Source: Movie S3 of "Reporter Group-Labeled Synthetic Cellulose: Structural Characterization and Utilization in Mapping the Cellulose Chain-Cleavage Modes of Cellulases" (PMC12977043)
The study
The authors make short synthetic cellulose chains tagged at the reducing end with p-nitrophenyl (cellulose-pNP). The chains self-assemble into an insoluble crystalline solid, which is used to study how cellulose-degrading enzymes cut chains. There are no cells.

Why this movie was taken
It is part of the real-time atomic force microscopy of TrCel7A, a processive cellobiohydrolase from the fungus Trichoderma reesei, added to cellulose-pNP. This movie concerns isolated sheets on mica; others show larger aggregates. Imaging is tapping mode in liquid (50 mM sodium acetate, pH 5.0). Single panel; colour appears to be height, not fluorescence (dark low, white high; colour bar labelled 10 nm). Scale bar 100 nm. Printed clock 00:00:00 to 00:51:47, apparently h:min:s. Magenta, green and blue arrows appear in the first frame; their meaning in this movie is not stated. Whether enzyme is already present at time zero is not stated.

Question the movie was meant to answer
Does the shape, area or height of isolated cellulose-pNP sheets change during exposure to TrCel7A, and if so where?

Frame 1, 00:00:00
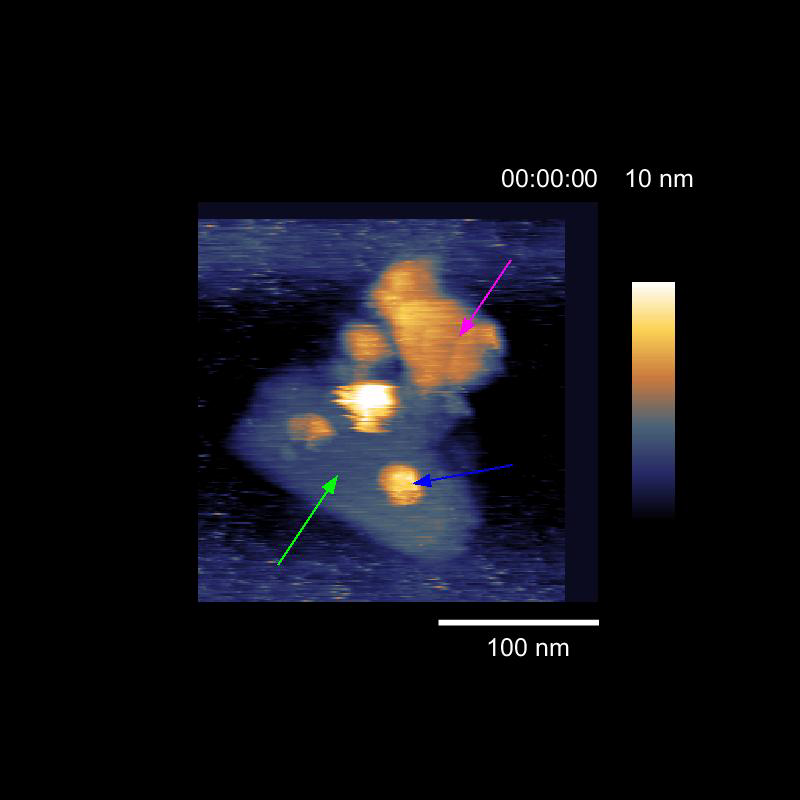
Short cellulose chains, each carrying a p-nitrophenyl group at its reducing end, have packed into thin crystalline sheets lying on mica. In related synthetic cello-oligomers, chains usually stand across the sheet's thickness, so its height roughly reflects chain length and its faces expose chain ends; that probably applies here, but height alone cannot show it. TrCel7A normally threads a chain, reducing end first, into its catalytic tunnel and releases mostly cellobiose as it advances. The question is whether it can capture such short, tagged chains, and whether material then leaves from sheet edges, faces or defects.

At time zero the substrate is a composite: a broad, thin sheet about 150 nm across, some 3–4 nm on the height scale, adjoins a thicker, lobed domain of roughly 6 nm. The thicker domain could be a second layer or a differently packed crystal. The thin sheet is smooth, with one fairly straight margin and a notched one opposite, so irregular edges alone will not prove digestion. Compact particles sit on it; the tallest is streaked along the scan lines, suggesting it is loosely held. They could be cellulose fragments or enzyme, perhaps clustered; at about 25 nm wide, even allowing for tip broadening, a single Cel7A cannot be assigned.

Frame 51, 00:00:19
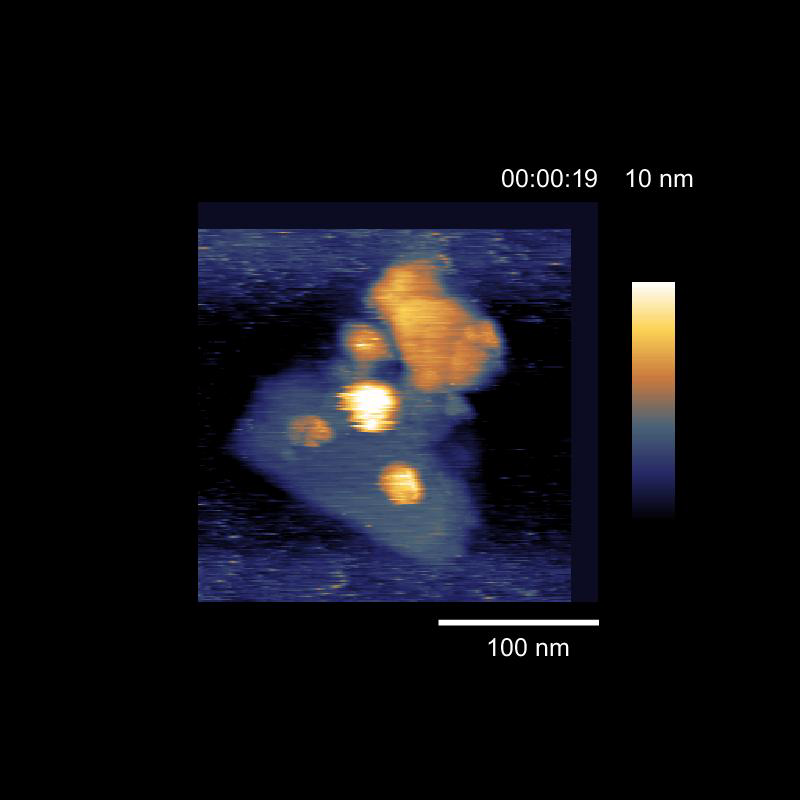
The cellulose crystals hold together over these 19 seconds, with no resolvable loss of material. The thin sheet keeps its height, straight margin and notches, and the thicker domain keeps its lobes. Small differences along the thicker domain's rim, including a speck at its far tip, are no larger than scan-to-scan noise.

The particles also stay on the same sites. The tallest looks rounder but remains streaked, so it probably rocks or deforms under the tip while staying anchored.

On long-chain crystalline cellulose, Cel7A has been seen sliding at several nanometres per second, far enough to notice in this time. The lack of such travel here does not rule out enzyme. If chains stand across the sheet, each offers only a few nanometres of track, directed into the crystal rather than along its face, so digestion would more likely appear as gradual pitting or edge retreat. Neither is visible yet.

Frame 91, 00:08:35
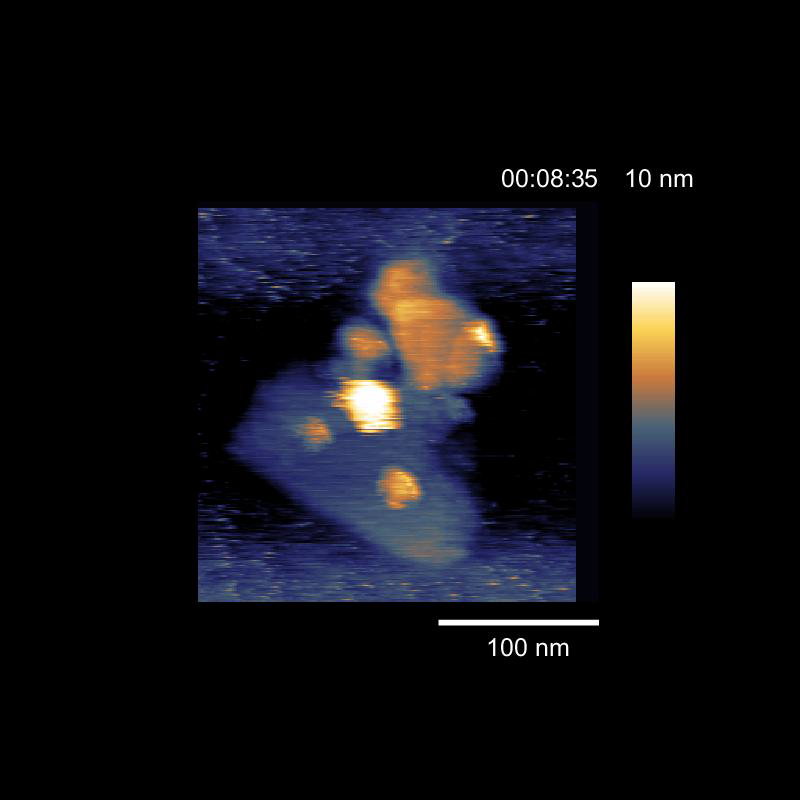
The thin sheet keeps its outline for more than eight minutes: its straight margin and notches persist without visible pits. Its slightly lower apparent height cannot be read as thinning, because height readings rise and fall together across the whole structure. Nothing in the frames shows whether TrCel7A is present yet, so this stability cannot be called resistance to digestion.

The thicker domain has changed at one spot. A compact bump grew on its outer rim, where the surface was already slightly raised. It was clear by 2:13, varied in height from scan to scan for several minutes, and has stayed at that site since, its top standing roughly 3 nm above its surroundings. A cellulose flake lifting at the edge, a loose deposit settling there, or bound TrCel7A would each fit; its height and stillness cannot separate them. If it is enzyme, it is dwelling rather than sliding.

The domain's far lobe and the smallest particle on the thin sheet look slightly smaller, but the particle's footprint stays within scan-to-scan scatter, so neither counts as digestion. The tallest particle remains anchored.

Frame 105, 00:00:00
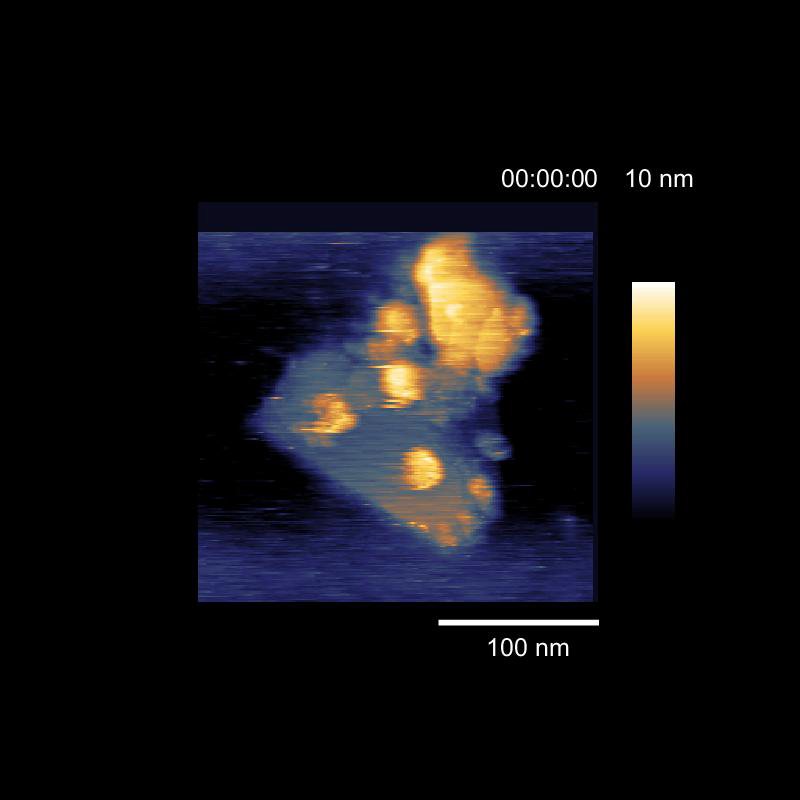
The sheet assembly was stable up to 00:11:15, then the clock restarts at zero after a gap of unknown length. Because the study adds TrCel7A to imaged cellulose, the first run was probably an enzyme-free baseline, with enzyme added in the gap. If so, that run shows that the crystals survive scanning, and its rim bump was more likely a lifted flake or loose deposit than enzyme. The bump had already begun to shrink by 10:38, before the gap, and is gone after it; the rim lobe it sat on now lies nearly 2 nm below the domain's body.

Across the gap the thin sheet keeps its corner and straight margin, so the crystal has not broken up. New material has appeared on it. The corner particle nearly doubles its footprint, from about 360 to 700 nm², gaining a lower lobe and an outer skirt. Small bodies sit at the notched margin and the far end, and a raised spot about 1 nm high now marks the thicker domain near its inner margin. The tallest particle drops by about 2 nm relative to the sheet. Adsorbed TrCel7A is plausible for so many additions at once; redeposited cellulose, or a changed tip or tapping force, could contribute.

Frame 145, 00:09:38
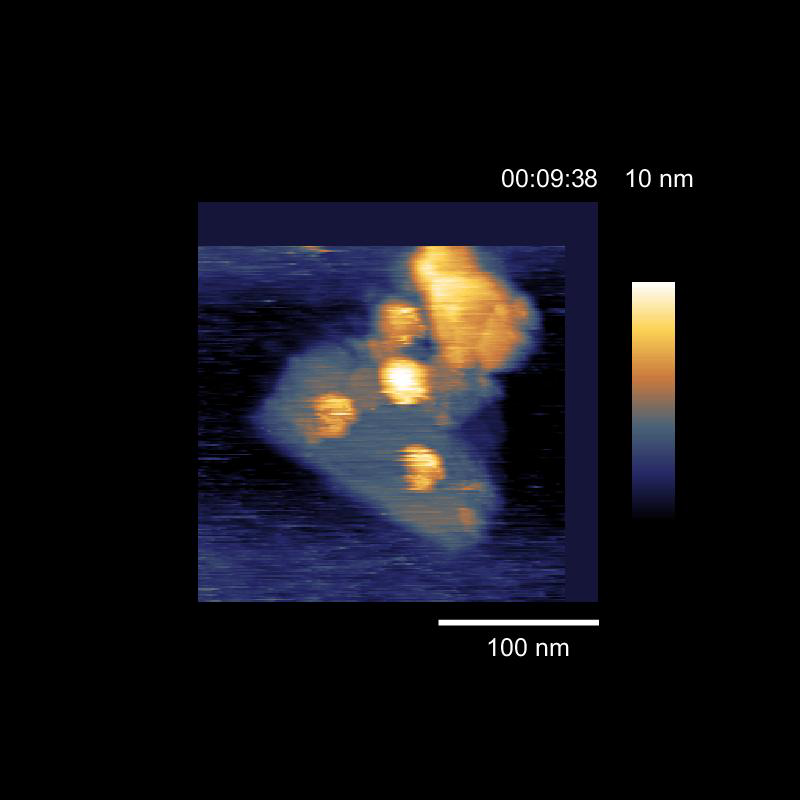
The thin sheet sheds most of the deposits at its far end while the crystal beneath keeps its outline, with no pits and no clear edge retreat. The faint body beside the notch is gone by about two minutes. The far-end rim particle persists much longer, standing well above the sheet until 6:43. From 6:59 to 7:42 it spreads inward toward the neighbouring particle, and by 8:16 almost all of it has gone. The other raised patches near that end shrink to one small remnant by 9:38. Because these bodies disappear relative to the sheet beside them, the height offset cannot explain it. Spreading before loss looks like a soft, weakly held clump being moved by the tip or desorbing; TrCel7A turning over on the surface, or digesting loosely packed cellulose, could look the same.

On the thicker domain, the raised spot near the inner margin reaches about 1.5 nm between 3:19 and 4:15, falls to about half that by 5:10, and then persists. A fainter spot near the outer rim weakens after eight minutes. The domain's far tip is simply cut off by the scan edge.

The larger particles stay anchored, and the corner one keeps its enlarged footprint. The tallest looks high again at 9:38, but relative to the sheet it is still more than 1 nm short of the first run. Digestion of the crystal itself remains undemonstrated.

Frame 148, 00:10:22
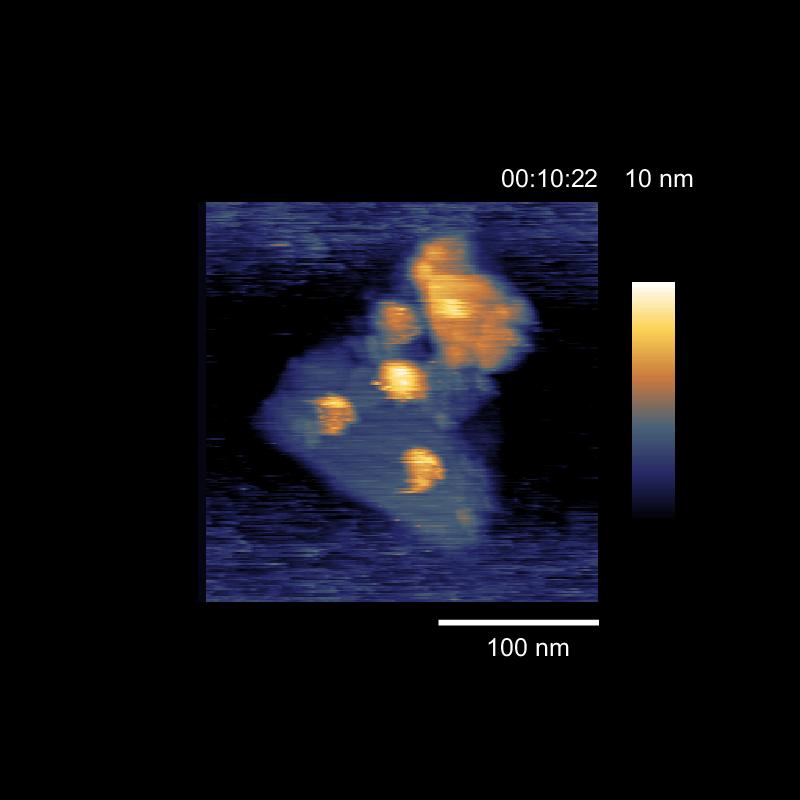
The crystals still keep their outlines over these 44 seconds, and the clearest change is on the thicker domain. The raised spot near its inner margin, present since this run began, strengthens from about 0.7 nm above its surroundings at 9:38–9:54 to about 1.5 nm at 10:22. It does so while the rest of the structure reads lower, so a height offset cannot produce it. TrCel7A binding there, if enzyme is present, would fit; so would a locally lifting flake or a soft deposit that the tip compresses less in one scan. It shows no clear travel, and one scan cannot show whether the gain lasts.

The domain's far tip is back in view and intact, confirming that it had only been cut off by the scan edge. The thin sheet's apparent thinning follows the general offset, with no pits or margin retreat. At its far end the last streak of the vanished rim particle is gone. The small remnant looks fainter but keeps about the same height above the sheet beside it, so it has not been lost. The particles stay anchored; their ragged, changing outlines probably reflect loose material moving under the tip rather than steady digestion.

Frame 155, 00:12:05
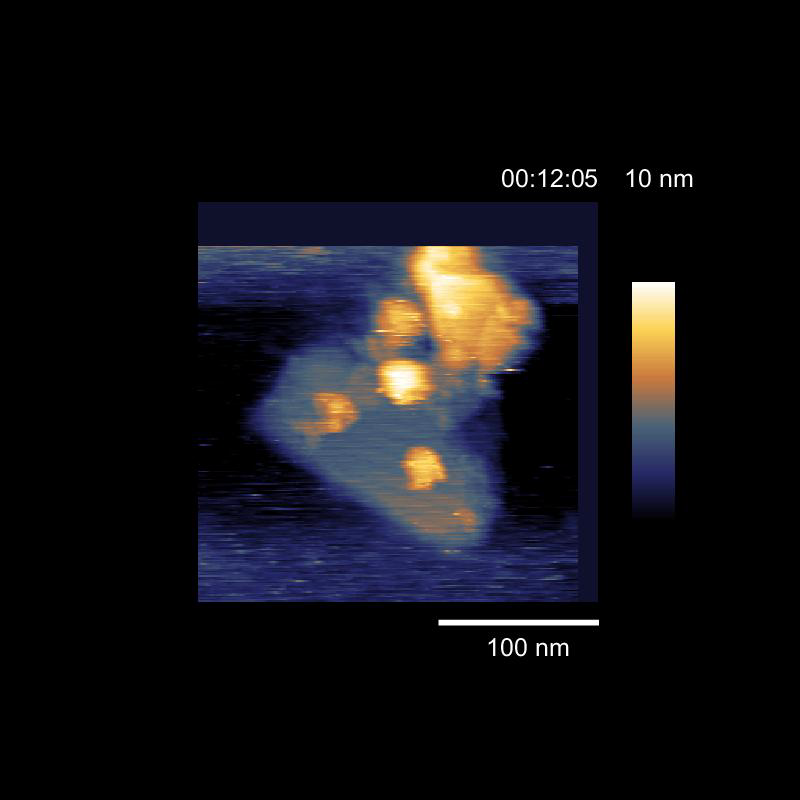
The thin crystal still shows no pits or lasting margin retreat, and the clearest change is in the particle near its corner. That particle loses roughly a fifth of its volume between about 11:02 and 12:05, measured against the sheet beside it, while the sheet, the tallest particle and the thicker domain all read higher by 12:05, so the general offset cannot explain it. A low, ragged skirt remains on its outer side, as if a loose clump were flattening or shedding material. TrCel7A eroding disordered cellulose, enzyme leaving a cluster, or the tip spreading a soft deposit could each do this. The particle toward the sheet's far end loses its trailing fringe and becomes more compact, but stays anchored.

The raised spot on the thicker domain falls back from about 1.5 nm to about 1 nm at 10:34 and to roughly 0.5 nm from 11:19 onward. Its gain at 10:22 was therefore brief, but the feature itself stays, so an anchored deposit or flake whose height varies fits better than an enzyme arriving at 10:22. The far-end remnant seems to fade and reappear, yet keeps about 0.6 nm over the adjoining sheet, so it has not been lost.

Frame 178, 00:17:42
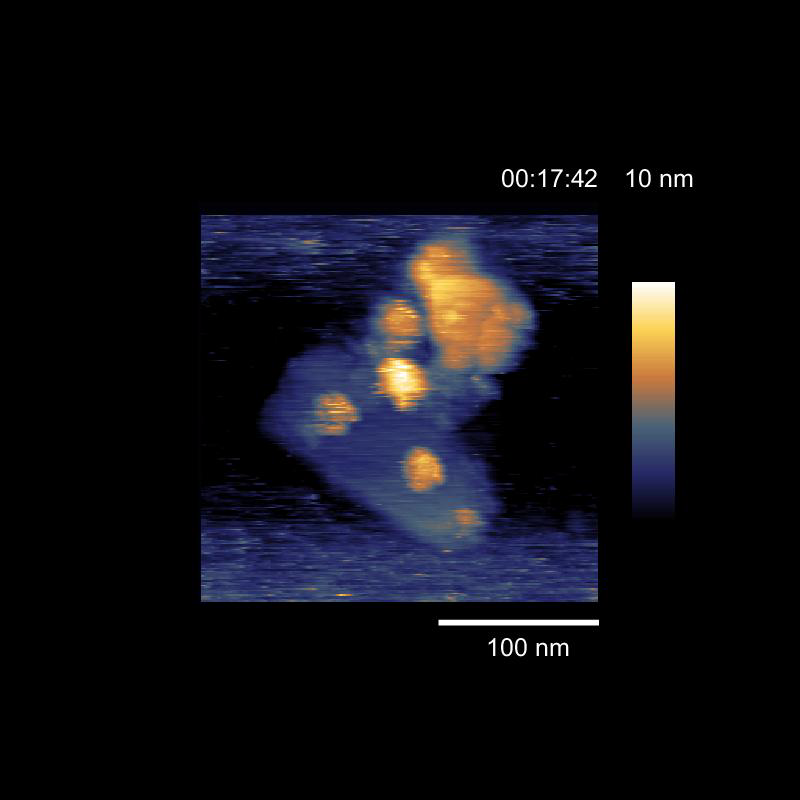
The crystals go through another five and a half minutes without demonstrable digestion. The thin sheet keeps its straight margin and notch and opens no pits. It reads lower and slightly smaller at 17:42, but it had read higher near 15:00 and the thicker domain and particles drop with it, so a shared height offset explains this better than chain removal.

Loosely held deposits remain the most changeable part. The corner particle stays low until about 14:00, then regains its height and volume over the sheet by about 16:30, so its drop at 12:05 was not steady erosion. Soft material spreading and gathering under the tip, or enzyme leaving and rebinding, would fit. Its outer skirt looks almost gone at 17:42, but that is the offset: measured against the adjoining sheet, the skirt is as high as before.

The thicker domain's raised spot stays at one site throughout, about half a nanometre above its surroundings, which favours an anchored feature. It could be a crystal defect, a flake or bound TrCel7A, but it does not travel.

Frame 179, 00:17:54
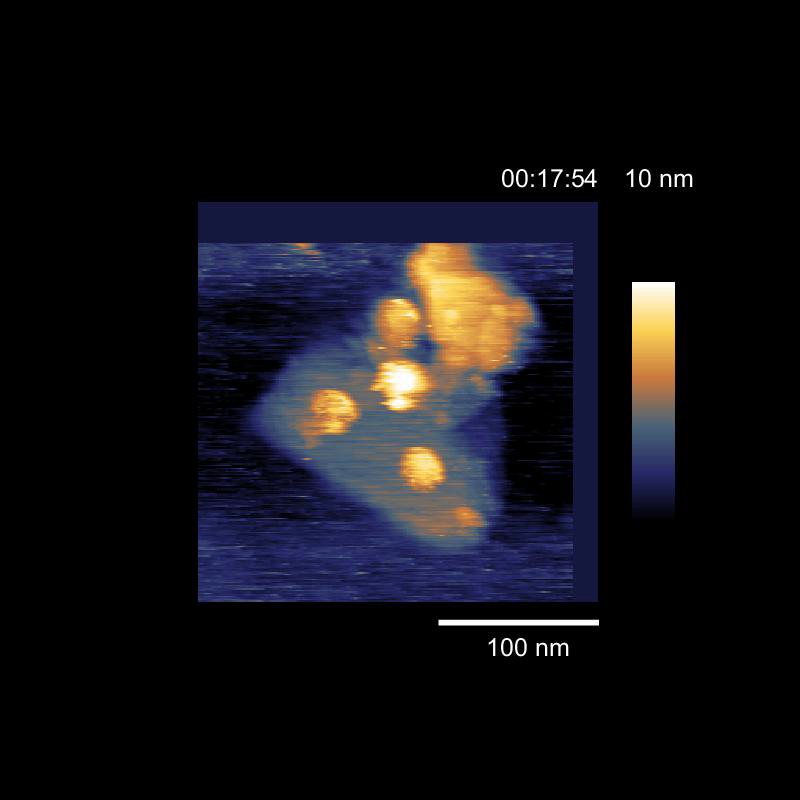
The crystals keep their form over these 12 seconds, and the sheet regains the height and extent it seemed to lose at 17:42. The thin sheet, thicker domain and particles all read higher together, which chain removal could not reverse, so that loss was a height offset and not digestion. The corner particle's low skirt looks full again on the same outer side; it had mostly dropped toward the dark end of the height range rather than left.

The thicker domain's raised spot stays at its site, again favouring an anchored feature, while the domain's far tip is only cut off by the scan edge. The tallest particle remains ragged along the scan lines but does not travel.

The low ledge inside the sheet's notch also shows more clearly. It is not new material: it has lain about 2 nm below the sheet in earlier scans as well, and rises into view with everything else. It is probably a thinner part of the crystal or a long-standing deposit. No pits or margin retreat accompany it.

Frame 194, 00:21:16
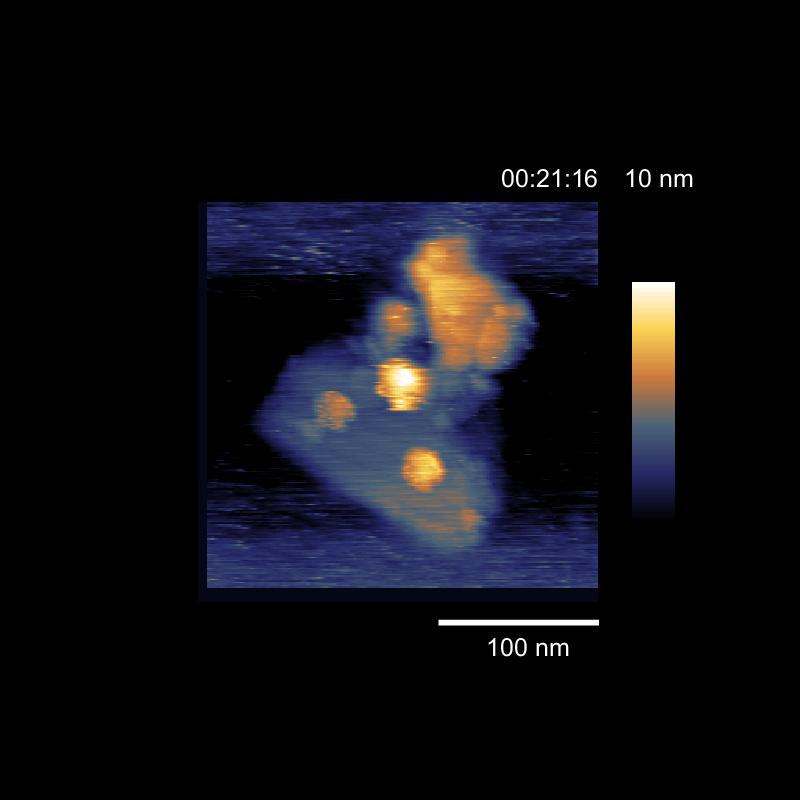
The thin crystal still resists visible digestion, while the particle near its corner loses part of its added material. Measured against the sheet beside it, its footprint falls from about 690 nm² just after 17:54 to about 580 nm² by 21:16, and its volume by about a fifth. Most of this goes from its lower lobe, starting around 19:00–19:40, and it stays smaller at 20:32, when the surrounding sheet reads nearly as high as at 17:54, so a height offset alone does not explain the change. At 21:16 its core also reads lower, with only a faint low patch on its outer side, but core height varies by as much between scans. Loose cellulose or clustered protein could be desorbing or being swept away by the tip; TrCel7A erosion would look similar.

The neighbouring particle beside the thicker domain also dims, but it recovers at 20:32 and so tracks the offset. The sheet keeps its corner and straight margin without pits, and the thicker domain's far tip is intact. The low ledge in the notch keeps its usual depth below the sheet, so neither growth nor loss is seen there.

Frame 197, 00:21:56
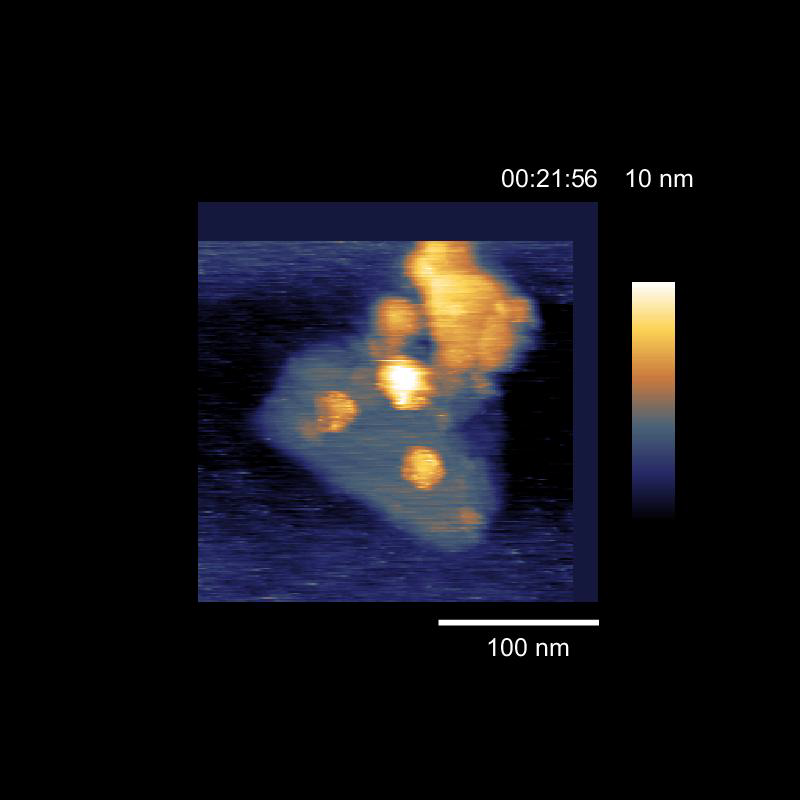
The sheet and its deposits are holding steady over these 40 seconds. The corner particle's core is high again by 21:28, drops at 21:44 and recovers by 21:56, largely in step with the thicker domain, so the low core at 21:16 was not lost material. The low patch on its outer side returns in the same scans. Its footprint, though, stays near 600 nm², short of the 690 nm² it had near 17:54, and it remains lopsided, lower on the side facing the sheet's corner. The earlier loss from its lower lobe therefore holds. TrCel7A erosion, desorption or tip sweeping could each leave it that way.

The thin crystal opens no pits and keeps its straight margin. Its far end reads lower while the thicker domain reads higher, which fits uneven levelling across the scan better than local digestion, especially as the small far-end remnant stays put. Low material bridging the tallest particle and its neighbour stands out more now, but it was already faintly present, so new enzyme binding is not required.

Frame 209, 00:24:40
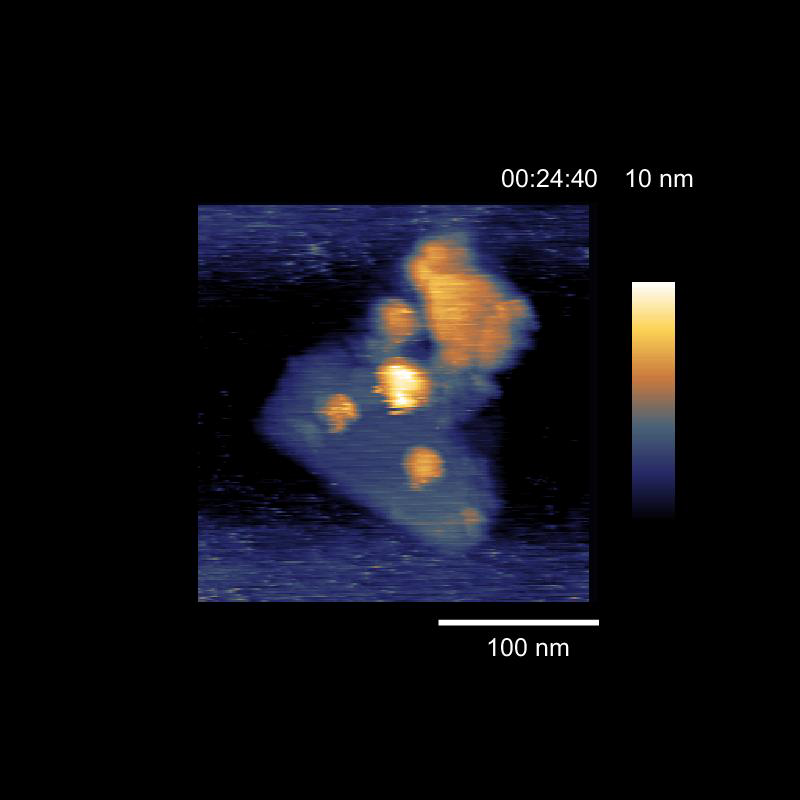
The cellulose crystals remain undigested at this resolution, and most of the apparent height loss by 24:40 is shared and reversible. The thin sheet, thicker domain and particles read lower at 22:50, highest at 23:15, then lower again through 24:40, whereas removed chains would not come back. The lower readings tend to coincide with scans that include the domain's far tip, so framing and levelling probably contribute. The sheet keeps its corner, straight margin and notch without pits, and the domain's tip and outer lobe are intact.

The corner particle is the exception. Its core stands as high above the sheet at 24:40 as before, even slightly higher, but its lower lobe and outer patch have shrunk by roughly a fifth since 23:15 when measured against the same sheet. Its low reading is therefore part offset and part a slow thinning of the loose material around a stable core. Desorption, tip sweeping or TrCel7A erosion would each fit. The bridge beside the tallest particle fades, returns and fades. No particle travels, so sliding enzyme is still not demonstrated.

